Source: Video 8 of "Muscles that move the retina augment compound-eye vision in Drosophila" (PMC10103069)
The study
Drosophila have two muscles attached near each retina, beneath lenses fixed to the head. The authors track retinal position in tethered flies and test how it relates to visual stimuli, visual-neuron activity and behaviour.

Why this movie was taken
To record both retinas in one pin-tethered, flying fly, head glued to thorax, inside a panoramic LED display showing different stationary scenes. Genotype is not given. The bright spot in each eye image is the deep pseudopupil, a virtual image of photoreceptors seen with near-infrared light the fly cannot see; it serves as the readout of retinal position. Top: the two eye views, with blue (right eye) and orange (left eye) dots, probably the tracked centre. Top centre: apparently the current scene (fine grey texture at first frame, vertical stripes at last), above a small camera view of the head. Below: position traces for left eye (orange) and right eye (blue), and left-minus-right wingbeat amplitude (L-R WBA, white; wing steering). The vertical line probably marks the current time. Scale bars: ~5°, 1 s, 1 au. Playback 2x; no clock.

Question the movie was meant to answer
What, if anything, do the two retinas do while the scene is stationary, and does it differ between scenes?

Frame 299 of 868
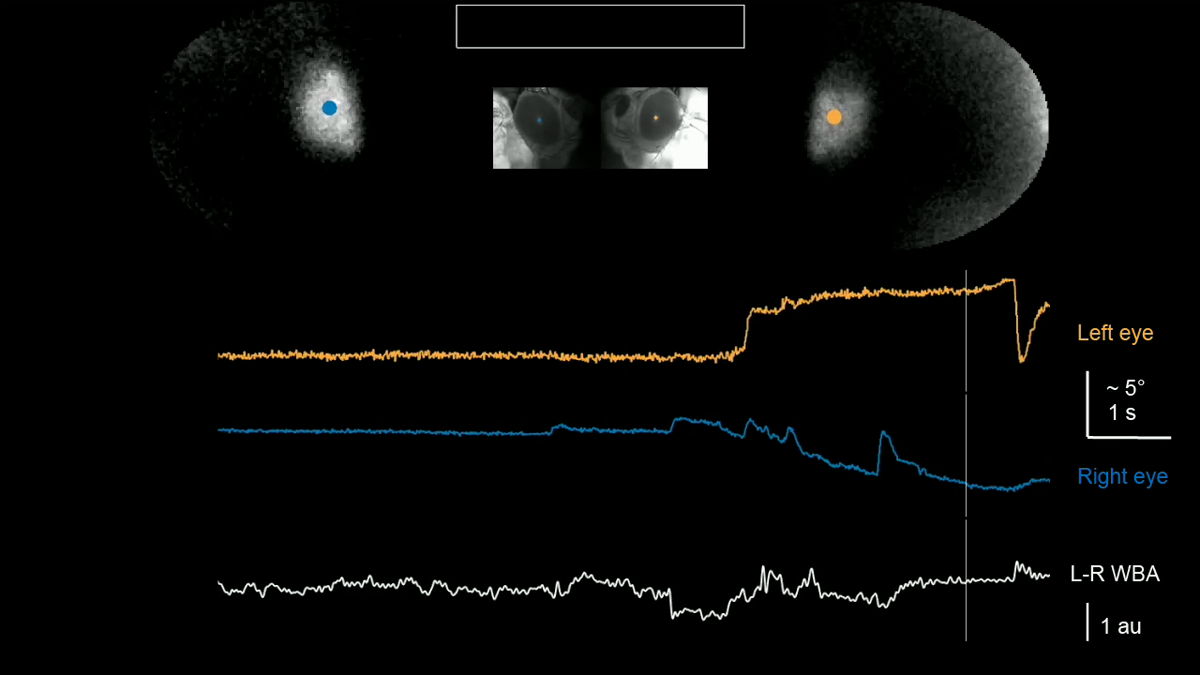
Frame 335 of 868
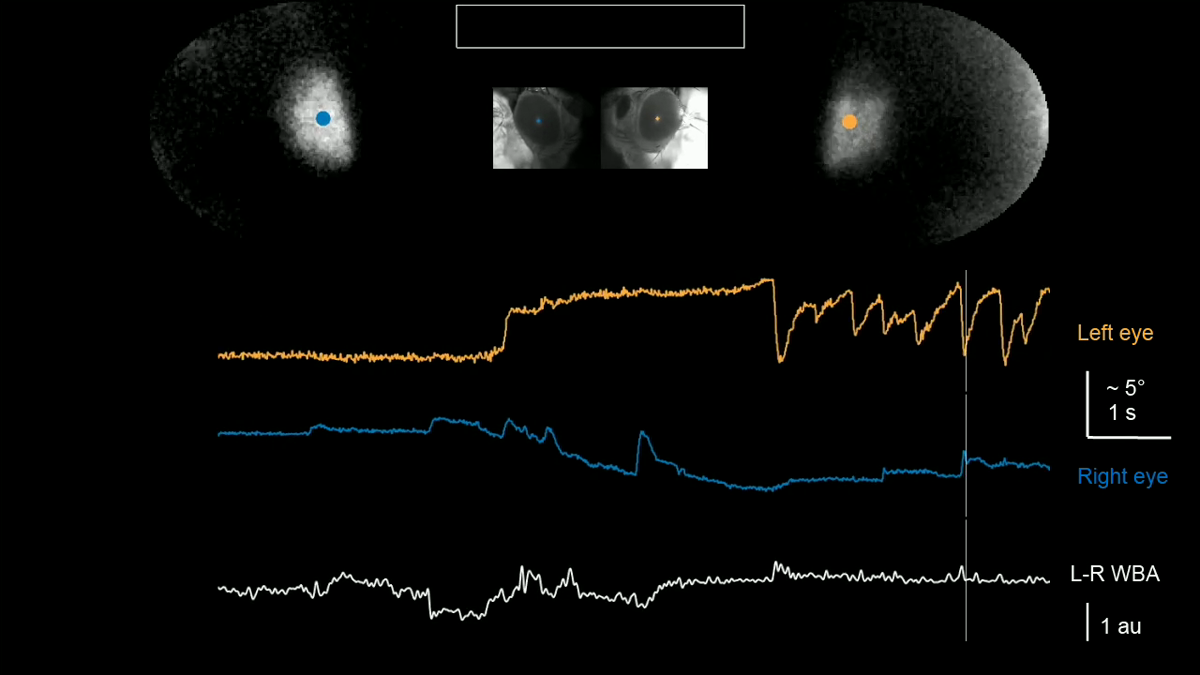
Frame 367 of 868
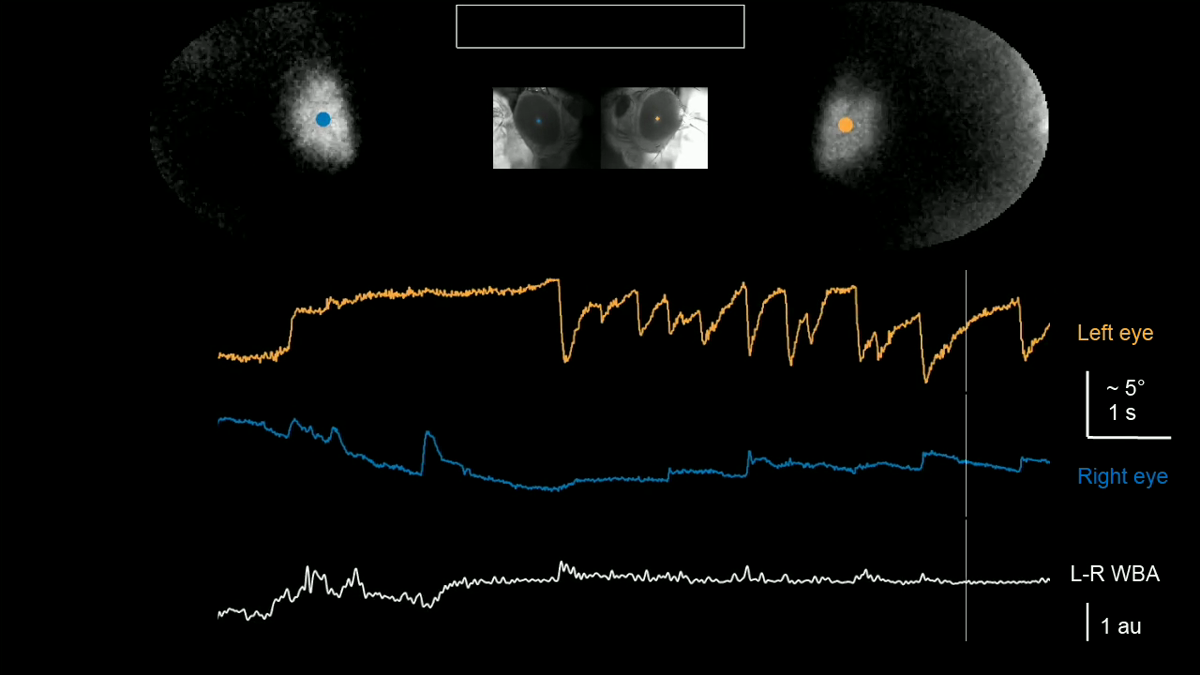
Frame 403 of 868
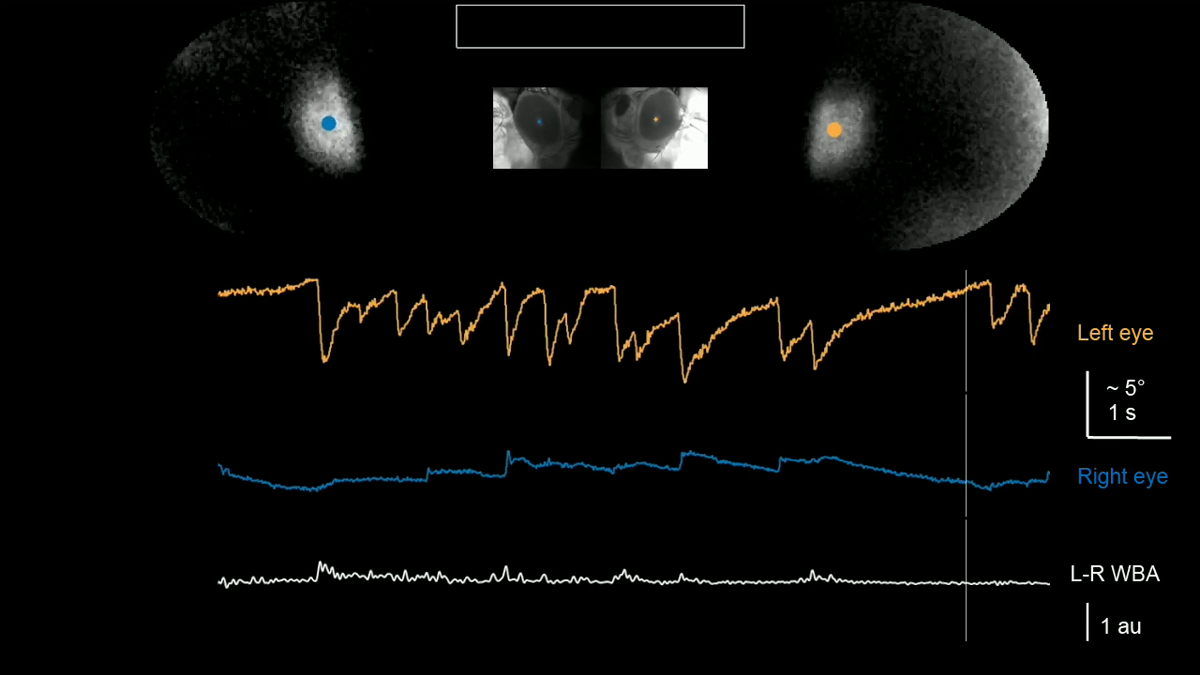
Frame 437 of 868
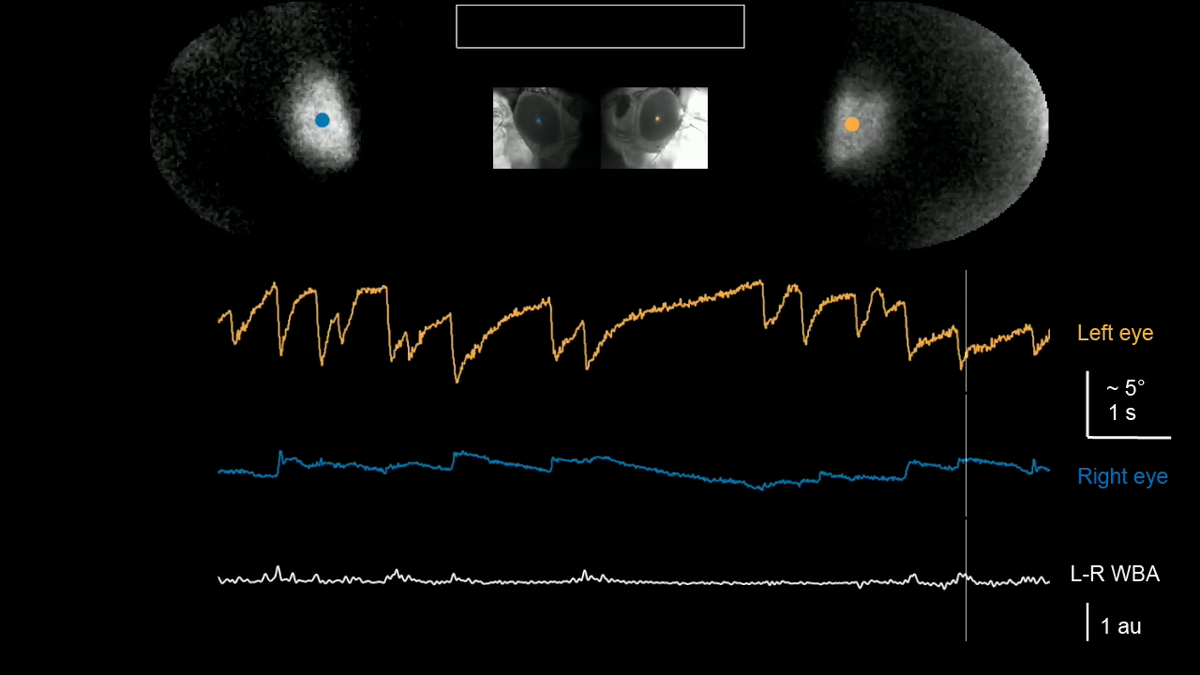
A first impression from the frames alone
A nystagmus-like sawtooth runs mainly in one eye with no visible scene. Seen: about 3-4 s after darkness begins, the left retina snaps outward by about 6°, then alternates inward creep with outward resets of about 1-5.5° at a variable pace for roughly 12 s. The right makes only small, occasional partner steps. Established: nystagmus normally follows image motion, and none is present here. Inference: an internal burst generator, apparently able to run on one side, is released when visual feedback disappears. Resets start from different positions, and arrival at a plateau does not trigger one, so it is not a simple position-threshold oscillator.

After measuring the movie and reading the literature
In darkness, one fly retina flicks in bursts
In one flying fly during one dark period, the left retina flicked outward 16 times in about 12 seconds while the right mostly made small flicks at the same moments, which looks like an uneven version of the large spontaneous dark movements the paper already reports.

Seen in one fly and one dark period: the left retina makes 16 outward resets of 0.8-6.1 degrees in about 12 seconds, irregularly (interval CV 0.82), starting from no fixed position. An independent measure of the bright spot agrees with the tracker. With texture or stripes this fly makes no event above 1.8 degrees. The observation is confirmed.

What is missing comes first. There is no second dark epoch, no second fly with both eyes shown in the dark, and no nerve or muscle recording. Darkness as the cause, and any generator, are therefore untested here.

The interpretation is partly supported. The burst is dominated by the left eye but not confined to it. At the 16 left resets the right eye steps outward by 0.34 degrees on average, above a circular-shift null (p < 0.001), yet only 5 of 16 partners exceed 0.3 degrees. Right steps have a left partner in 11 of 22 cases, but the 4 largest have one in only 1. That speaks against full sharing and for partial independence. In active seconds of darkness, the left moved more than twice as far in 14 of 26 and the right in 6, so a fixed left-eye fault is unlikely.

The reader's slow phase is also uncertain. Pooled speed falls from 7.8 to 2.3 degrees per second toward the inner end, which suggests leaky or elastic return. Event by event, only 9 of 14 left and 14 of 20 right phases decelerate. I have weakened my earlier claim accordingly. Wing-steering jitter also dropped during the burst, though it was as low in later epochs.

Elsewhere, irregular bursts occur in 1 of 4 other movies. Video 4, a flying fly, shows 32 snaps in 61 seconds, with photoreceptor tips moving alongside the pseudopupil, but its scene is unstated and one eye is shown. Video 6 in flight has many mostly small events; quiescent Videos 5 and 7 have none above 1.2 degrees.

The paper reports dark drift and saccades up to about 5 degrees and plots bilateral dark sawteeth in Fig. 4a. One-eye sawteeth appear in Fig. 3b under motion and unequal ones in Extended Data Fig. 6b in a silenced fly. Zebrafish larvae in darkness show a similar saccade-and-return pattern with unequal eyes.

What remains new is small: one-eye dominance in an intact fly in darkness, changing within one epoch. I judge it a new case of a known kind. The authors' five 30-second dark trials per fly could settle how often it happens.

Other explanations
1. Separate saccade generators per eye, released in the dark (close to the first reader). For: 11 of 16 left resets with little right movement; 3 of 4 large right jumps alone; Fig. 3b shows a flying fly with sawteeth in one eye while the other is nearly still, though under motion. Against: shared timing above chance in both directions; Fig. 4a dark example is bilateral. Probability 0.2. 'Runs on one side' in the strict sense is contradicted by the 5 of 16 clear partners.
2. Flight state. L-R WBA jitter fell from 0.056 (texture) to 0.029 au (burst), against the 'darkness' reading, but was as low in later dark (0.027) and early stripes (0.033). Wings are not visible, so a flight pause is not excluded. Quiescent Videos 5 and 7 lack large events, against it. Probability 0.08.
3. Mechanical fault of the left eye. For: single fly. Against: left steady with texture, right makes large solo jumps (4 of at least 2 deg). Probability 0.05.
4. Tracking or display artefact. Against: centroid r = 0.97; Video 4 shows pseudopupil and photoreceptor tips moving together. Probability 0.02.
5. Nystagmus following residual motion: head glued and panel dark; that the arena gave no light is the authors' description, not tested. Included in the remainder.

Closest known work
PMC10103069 (opened, source paper, nearest): same preparation and dark screen, large dark saccades plus drift, and one-eye sawteeth plotted under motion (Fig. 3b) and in a silenced fly (ED 6b). Left as new: only that in intact darkness one eye can dominate for about 12 s and the larger jumps then come from the other eye; one fly, one epoch.
PMC5050213 (opened, passages): zebrafish larvae in the dark, outward saccades with exponential return, unequal in the two eyes, shared timing with partly separate burst and integrator pools. Differs: fish, conjugate direction, smaller inequality.
PMC8209155 (opened, passages): monocular saccades and single-eye neurons in zebrafish; induced by visual stimuli.
PMC7618497 (opened, passages): saccade types and monocular control in larval zebrafish.
PMC4126468 (opened, passages): review of fly retinal micro-movements; cites Patterson 1973 on spontaneous eye-muscle activity and light/dark adaptation, which I could not open and which could be closer.

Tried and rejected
Stitching at 13 px per kept frame smeared steps; corrected. Fixed position threshold: rejected, starts span 1.4-5.9 deg. Regular oscillator: rejected, CV 0.82. Strict one-sidedness: rejected, 5 of 16 clear partners and p < 0.001. Fully shared command: not supported for large right jumps (1 of 4). Uniform decelerating slow phase: weakened from my first report (9 of 14, 14 of 20). Single-exponential fits: too few usable. Quiet wing steering as a specific cause: not specific. The random-time null was replaced by a circular shift, which still treats one short burst from one fly, so the p-values are descriptive. Video 4 degrees use its drawn scale bar read by eye.

